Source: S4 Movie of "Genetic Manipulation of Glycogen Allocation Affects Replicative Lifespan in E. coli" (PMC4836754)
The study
The authors follow single Escherichia coli cells over many divisions and ask whether changes in carbohydrate storage affect replicative aging. An individual is defined by its older cell pole. They compare wild type with a mutant in the carbon storage regulator gene csrA.

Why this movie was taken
To observe the glycogen synthase GlgA fused to GFP (green), used as an indicator of where glycogen is. The caption says the cells are wild type (MG1655) carrying a plasmid with IPTG-inducible GlgA-GFP; a companion movie shows csrA mutant cells with the same fusion. The genotype is not printed in the frames, so it rests on the caption alone. Cells grow in LB at 30°C in a microfluidic device with parallel channels 1.2 µm wide. The grey image showing cells and channels is probably transmitted light (not stated). One frame every 10 min; the timer at top left (hh:mm:ss) runs from 00:00:00 to 15:00:00. No scale bar.

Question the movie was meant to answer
Where in the cells is the GlgA-GFP signal, and does its distribution change as the cells grow and divide?

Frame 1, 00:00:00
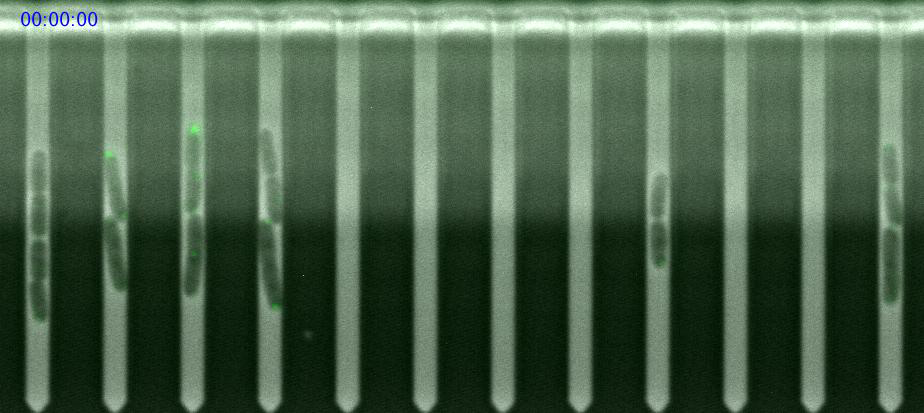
Each E. coli cell can store surplus carbon as glycogen: GlgC makes ADP-glucose, GlgA adds its glucose to growing glucan chains, and GlgB branches them. From other work, CsrA restrains this pathway by blocking translation of glg mRNAs, so these cells, wild type according to the caption, should store modest amounts. Because IPTG drives GlgA-GFP from a plasmid, its brightness does not report native glgA control; its position is the informative part, and it marks glycogen only indirectly.

Every division makes two new poles at the septum and leaves each daughter one older pole. Material that stays at a pole would therefore pass to the cell inheriting that pole, so the experiment can test whether GlgA-GFP is shared evenly or retained in an older-pole lineage.

At the start, short files of rod-shaped cells occupy six channels, with plenty of room to grow. GlgA-GFP is already uneven: compact foci sit at the outer poles of some end cells, fainter ones lie near cell junctions or inside cells, and other cells show little signal. Polar foci could be enzyme bound to glycogen, probably kept out of mid-cell by the nucleoid, or aggregates of the overproduced fusion. One frame cannot separate these, nor tell which pole is older.

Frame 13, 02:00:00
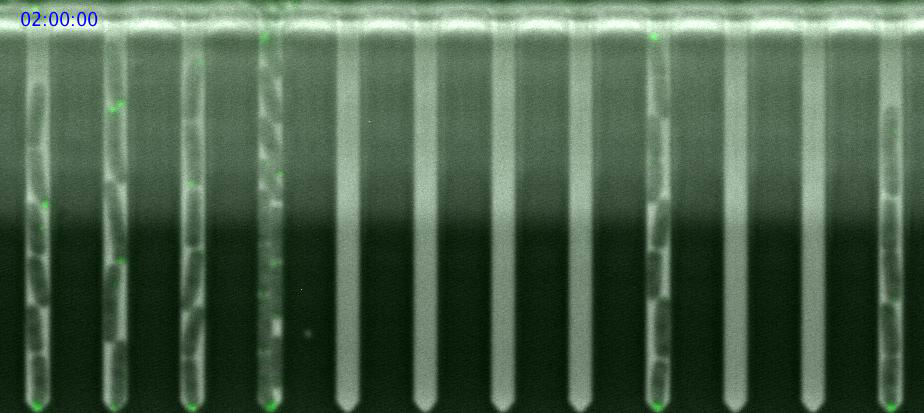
The E. coli cells are growing and dividing exponentially, and GlgA-GFP is staying in compact foci at poles instead of spreading through the new cytoplasm. One channel's file goes from two cells to about four in the first 40 min and is about 3.5 times its starting length by 80 min. Growth pushes the files both ways, so open-end cells leave, taking some bright foci with them.

The clearest case is the fourth file, whose inner end pole already carried a focus at the start. That focus reaches the closed end and remains there through 2 h, while septa form elsewhere. All six closed-end cells now have signal at this pole, including some where it was faint or absent before. Since a septum makes only the opposite pole, this one is the older, which partly resolves the earlier uncertainty.

Nucleoid exclusion probably favours retention, but glycogen-bound enzyme and fusion aggregates remain indistinguishable. Foci also lie at cell junctions, so localization is not exclusive to these oldest poles.

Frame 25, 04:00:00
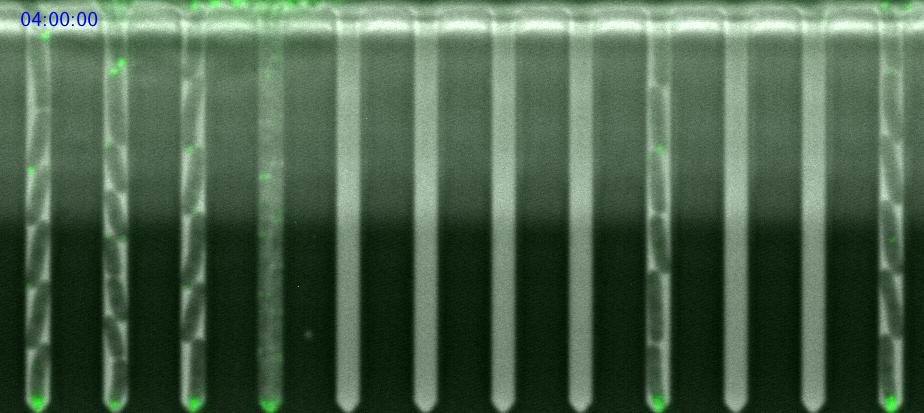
GlgA-GFP is building up at the oldest poles while the cells keep dividing. The focus at each closed-end pole persists through about three doublings and becomes larger and brighter in most channels, least so in the second, so these poles are gaining fusion protein, not just retaining the original deposit.

Younger poles appear to start the same process later. In the second channel, a faint focus at a cell junction at 03:00 becomes a bright pair by 03:20, one on each side, probably one in each sister's pole. The pair is then carried outward, doubling its distance from the closed end in about 40 min, which gives the growth rate. Many junctions nearest the closed end, which are the most recent, show little signal, while brighter foci lie farther out. This suggests gradual accumulation with pole age.

Most outer foci leave with their cells, whereas the closed-end cell keeps its own. Growth of the foci fits glycogen binding or continuing aggregation equally well. In the crowded fourth channel, single cells can no longer be followed.

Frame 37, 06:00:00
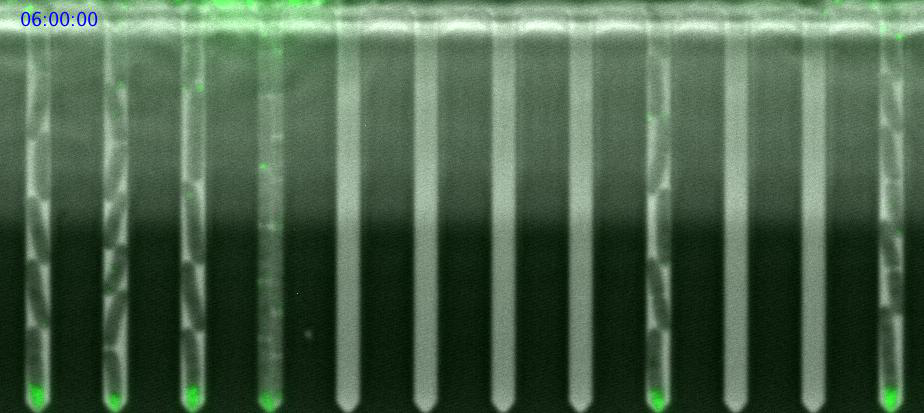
The oldest poles keep collecting GlgA-GFP, and the deposits are outgrowing the pole tip. By 06:00, most closed-end foci have become broad caps reaching into the cell body, most clearly in the first and third channels; the second remains the smallest. Because the septum forms away from this pole, the closed-end cell keeps its cap at each division, while its new sister leaves with little visible signal. Newly made fusion is probably captured by the existing deposit faster than it is lost.

This load has not visibly slowed the files: in the first and third channels, junction foci move about 1.5 times farther from the closed end between 05:20 and 05:40, a doubling time of roughly 35 min. That is close to the earlier rate, though it measures the file rather than the oldest cell alone.

Younger junction foci, some paired, still appear partway along the files and are carried out, supporting accumulation with pole age. The cap's size alone cannot distinguish glycogen-bound enzyme from aggregate.

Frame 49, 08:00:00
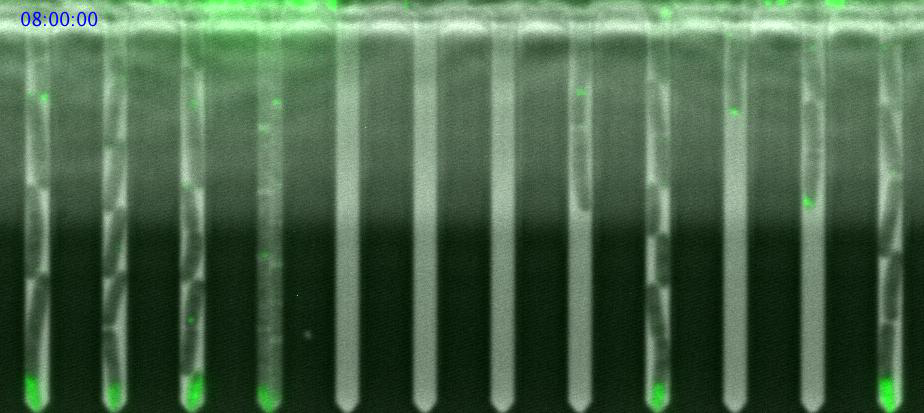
The oldest poles go on accumulating GlgA-GFP: by 08:00 most closed-end caps, clearest in the first, third and last channels, extend further into the cell body, while the second and fourth stay smallest.

In the third channel, division now has a different outcome. At about 07:00 a septum closes just beyond the cap, leaving a short closed-end cell that is almost all deposit. In the next hour it lengthens only slightly and does not divide, although its sister does and other closed-end cells still divide farther from their caps. Probably the deposit leaves too little working cytoplasm, or no chromosome. In other E. coli, growth falls with the fraction of the cell an aggregate occupies, not its mere presence (PMC12802146).

The sister has a faint focus inside its body at 07:40; by 08:00 this is brighter and beside the sister's own forming septum. It probably formed between separating nucleoids, so polar foci need not start at old poles.

From about 07:00, stray cells colonize three empty channels. In two, GlgA-GFP stays on the leading pole as it advances, with no wall at its tip, so the closed end itself does not cause accumulation. The third newcomer's leading pole is nearly unlabelled and probably younger.

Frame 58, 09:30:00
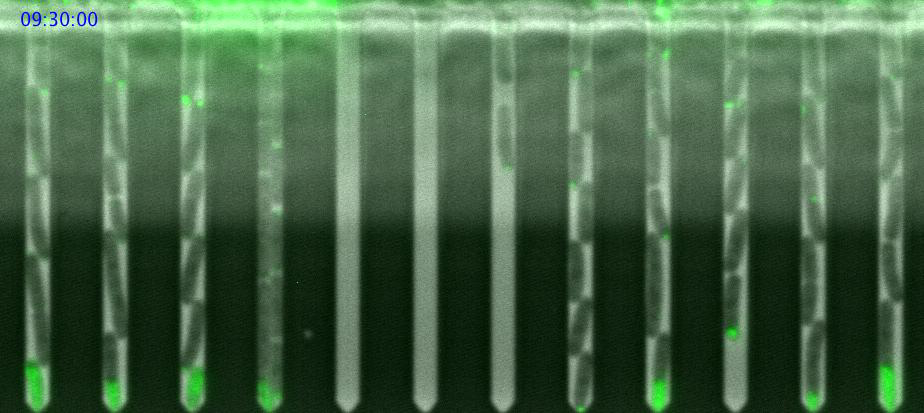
GlgA-GFP follows the pole it occupies, and the colonizing cells now make this plain. In the eleventh channel, the leading cell separates from its file by 08:20 and reaches the closed end with its focus at about 08:40; fifty minutes later that deposit is still much smaller than the original caps, as expected if load reflects accumulation history. In the tenth channel, the leading focus more than doubles in signal before touching the end wall, so the wall is not needed for retention or growth. The eighth channel's leading pole, nearly unlabelled at 08:00, has a small focus by 09:30, as expected of a younger pole starting to accumulate.

A second old-pole cell now becomes nearly all deposit. In the first channel, the closed-end cell divides at about 09:10 with the septum at the cap's edge. In the third, the laden closed-end cell has not divided since 07:00 and stops lengthening by about 09:00, while its sister divides repeatedly and sustains the file. The last channel's closed-end cell carries a larger deposit yet still divides beyond its cap, so load alone does not predict arrest.

In the third channel, junction foci carried outward end as a bright pair, so accumulation is not confined to the oldest pole. Glycogen-bound enzyme and aggregate remain indistinguishable.

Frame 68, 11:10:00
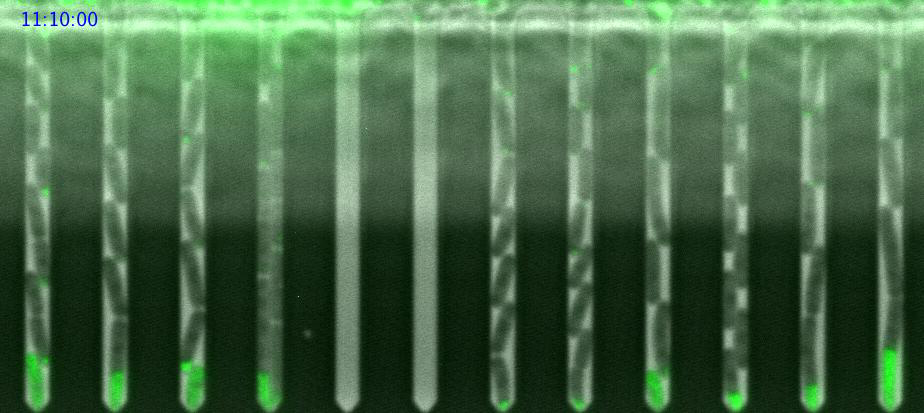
The most heavily filled old-pole cells have stopped growing, while their neighbours carry on the files. In the ninth channel, a septum closes at the cap's edge at about 09:40. This closed-end cell and those of the first and third channels, each cut off in the same way, then neither divide nor visibly lengthen up to 11:10. Their GlgA-GFP signal also stops rising, whereas it still rises in the second and last channels, whose closed-end cells keep dividing beyond their caps. Slow growth is therefore not what concentrates the fusion; accumulation and growth end together.

Arrest fixes the next pole in place. In the third channel, a compact focus appears by 10:00 at the inner pole of the neighbouring rod, whose boundary with the laden cell is visible, and stays there while that rod divides repeatedly. In the first, a similar focus sits at the neighbour's inner pole by 11:10. Each neighbour now retains an ageing pole of its own.

The seventh channel repeats colonization: a leading pole carries its small focus to the closed end by 10:20, and the deposit is still small at 11:10. The tenth channel's deposit persists while its cells crowd and overlap for a time. Glycogen and aggregate remain unresolved.

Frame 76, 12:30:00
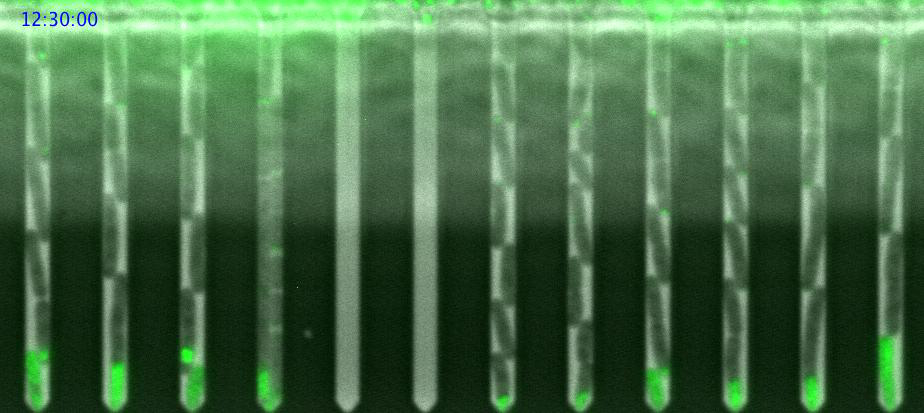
The arrest of old-pole cells is passing to more lineages while the next poles load. In the last channel, a septum at about 12:20 falls at the edge of the longest cap, leaving a closed-end cell filled by its deposit, as happened earlier in the first, third and ninth channels.

In the third channel, the neighbour's polar focus brightens and rounds up, its area rising about fivefold between 11:10 and 12:30, while its inner edge hardly moves because the static closed-end cell lies behind it. The static cell does not lose matching signal, so this is probably new accumulation at an ageing pole, not material shed from the first deposit. The first channel's adjoining focus behaves alike, only more slowly. That file still grows: a junction focus farther out more than doubles its distance from the closed end between 11:10 and 12:00, which the neighbour and its descendants must supply.

The second channel's cap enlarges and brightens steadily, yet its closed-end cell still divides. This cell has become long, and the cap occupies well under half of it at 12:00, so free space beyond the deposit may matter more than total load. The tenth and eleventh deposits also extend inward.

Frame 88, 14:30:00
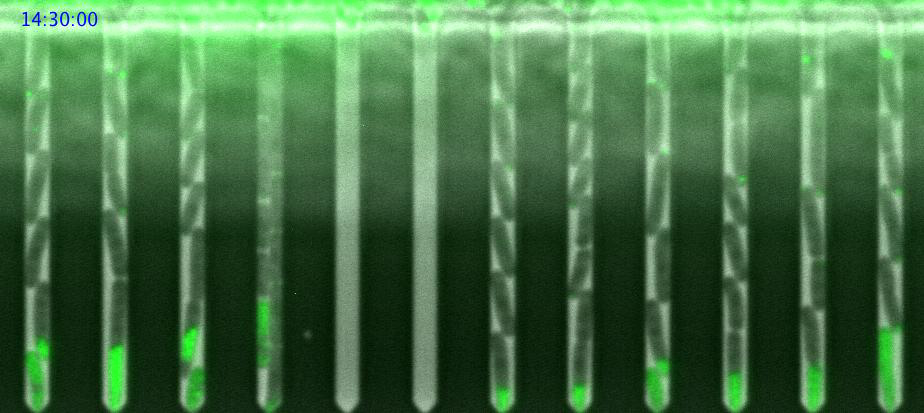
GlgA-GFP is turning a second cell into a heavily loaded one. In the third channel, the neighbour's deposit lengthens steadily outward into a broad cap, roughly doubling in area over two hours, while its inner end barely moves against the static closed-end cell. This neighbour still divides, at about 13:40 and 14:00, and releases lightly labelled daughters. In the ninth channel, the neighbour's inner pole gains a persistent focus from about 12:40, as in the first.

In the last channel, signal fills the closed-end cell. Since its septum closed at the cap's edge, the cell has hardly lengthened and its signal has not risen. The second channel differs: its deposit is now the brightest, but fills only about half of a long cell, which divides again at about 12:50 and 14:30. This supports free cell space, not absolute load, as the limit, though it is only a correlation.

The fourth channel breaks the pattern. From about 13:00 a laden rod moves outward, leaving little signal at the closed end. From 14:00 the rod, with a weaker patch at its inner end, keeps a constant length, so it is being displaced, probably by crowded cells that squeezed past it. There the closed end no longer marks the oldest pole. The deposit travels undispersed. Glycogen and aggregate remain unresolved.

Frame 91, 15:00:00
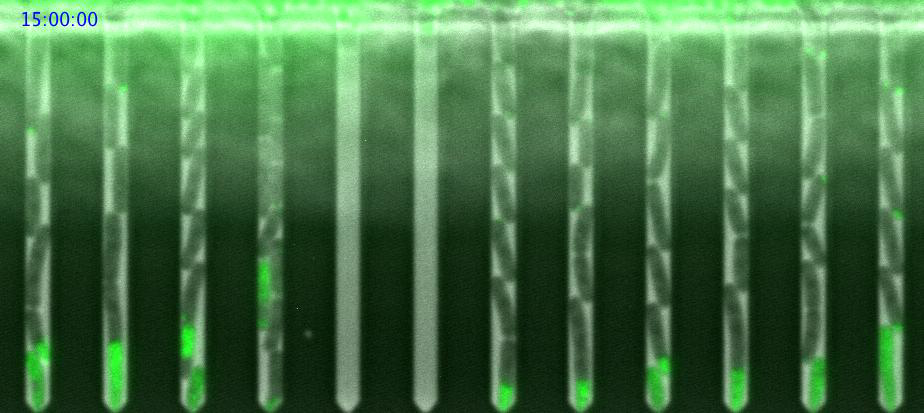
The GlgA-GFP-laden cells have become nearly static passengers in growing lineages. In the fourth channel, the laden rod is carried outward without appreciable lengthening or loss of signal. Its inner edge roughly doubles its distance from the closed end in 30 min, and weakly labelled cells become visible behind it. Their growth probably pushes it, supporting displacement of an arrested cell over active elongation.

The eleventh channel, colonized after 08:00, now repeats the older channels' sequence: at about 14:40 a septum falls at the edge of its cap, leaving a short closed-end cell almost filled by deposit. Whether it will grow again cannot be seen.

In the second channel, a junction focus nearly doubles its distance from the cap's outer edge while that edge barely shifts. The doubling time, roughly 33 min, is close to the early rate, so the unlabelled part of the closed-end cell and the cells beyond it supply the growth. The third channel's neighbour divides again at about 14:40 and keeps its deposit nearly in place.

Over 15 h, GlgA-GFP remains uneven: small at younger junctions, retained and enlarged at older poles. The older-pole cell thus inherits the deposit. Whether it is glycogen or fusion aggregate, and whether it causes the arrest, remains open.

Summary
Each E. coli division creates two new poles and leaves each daughter an older one, so material held at a pole passes down one lineage. GlgA-GFP starts at 00:00 as small foci at some poles and cell junctions. By 02:00 all six original closed-end poles carry signal, and through about three doublings by 04:00 most deposits enlarge while outer cells leave the channels. From 06:00 the deposits become caps extending into the cell body, and new sisters leave with little visible signal. Stray cells colonize more channels from about 07:00; their leading poles carry or begin small deposits, which enlarge. In the third channel at 07:00, the first at 09:10, the ninth at 09:40 and the last at 12:20, a septum falls at the cap's edge. Each leaves a closed-end cell nearly filled by deposit, which does not divide again and soon stops growing. Neighbours sustain the files, with doubling times near 30–45 min throughout, and load their own retained poles. The second channel's closed-end cell keeps dividing. By 15:00 a laden rod in the fourth channel has been displaced outward, its deposit intact.

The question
GlgA-GFP is concentrated at cell poles, including those meeting at junctions, and most strongly at the oldest poles. Its distribution changes through retention and accumulation: 00:00 shows small scattered foci, 04:00 bright closed-end poles, and 09:30–15:00 caps filling some end cells, while younger cells stay faint. Division therefore shares the fusion unequally, favouring the older-pole cell. In the companion csrA movie, signal occupies much larger parts of cells from the start. The movie answers clearly for the fusion protein, but only partly for glycogen. A different glycogen sensor also grows at the old pole of wild-type mother cells over generations (PMC12706056), which makes glycogen plausible. Still, overproduced fusion could aggregate, and no glycogen stain, GFP-only control or untagged strain is shown here. Crowding in the fourth channel limits tracking.

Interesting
First, arrest follows the division that leaves the deposit filling the closed-end cell, not a fixed load: the second channel's cell carries the brightest deposit but stays long and divides. Signal stops rising once the cell is cut off, which argues against slow growth concentrating the fusion. The daughter may lack working cytoplasm or a chromosome; in the companion csrA movie of Hns-GFP, arrested old-pole cells show no normal nucleoid pattern. I am confident of the arrest, unsure of its cause. DNA labelling in these cells would test the idea, and inactive GlgA, varied IPTG or cells unable to make glycogen would test the role of the deposit.

Second, arrest passes outward. In the third channel the neighbour's fixed pole builds a second deposit after 10:00. The companion csrA files do the same faster: their first closed-end cells stop within about 1.5–4 h, then the next in series every few hours. Wild-type cells with this fusion may follow the same course more slowly. An untagged wild type in the same device would show whether the fusion itself drives it.

Third, in the fourth channel weakly labelled cells appear behind the laden rod by 15:00. Growing relatives may displace arrested cells, so the closed end does not always mark the oldest pole. I am fairly confident of displacement; lineage tracking in channels of different widths would test the mechanism.

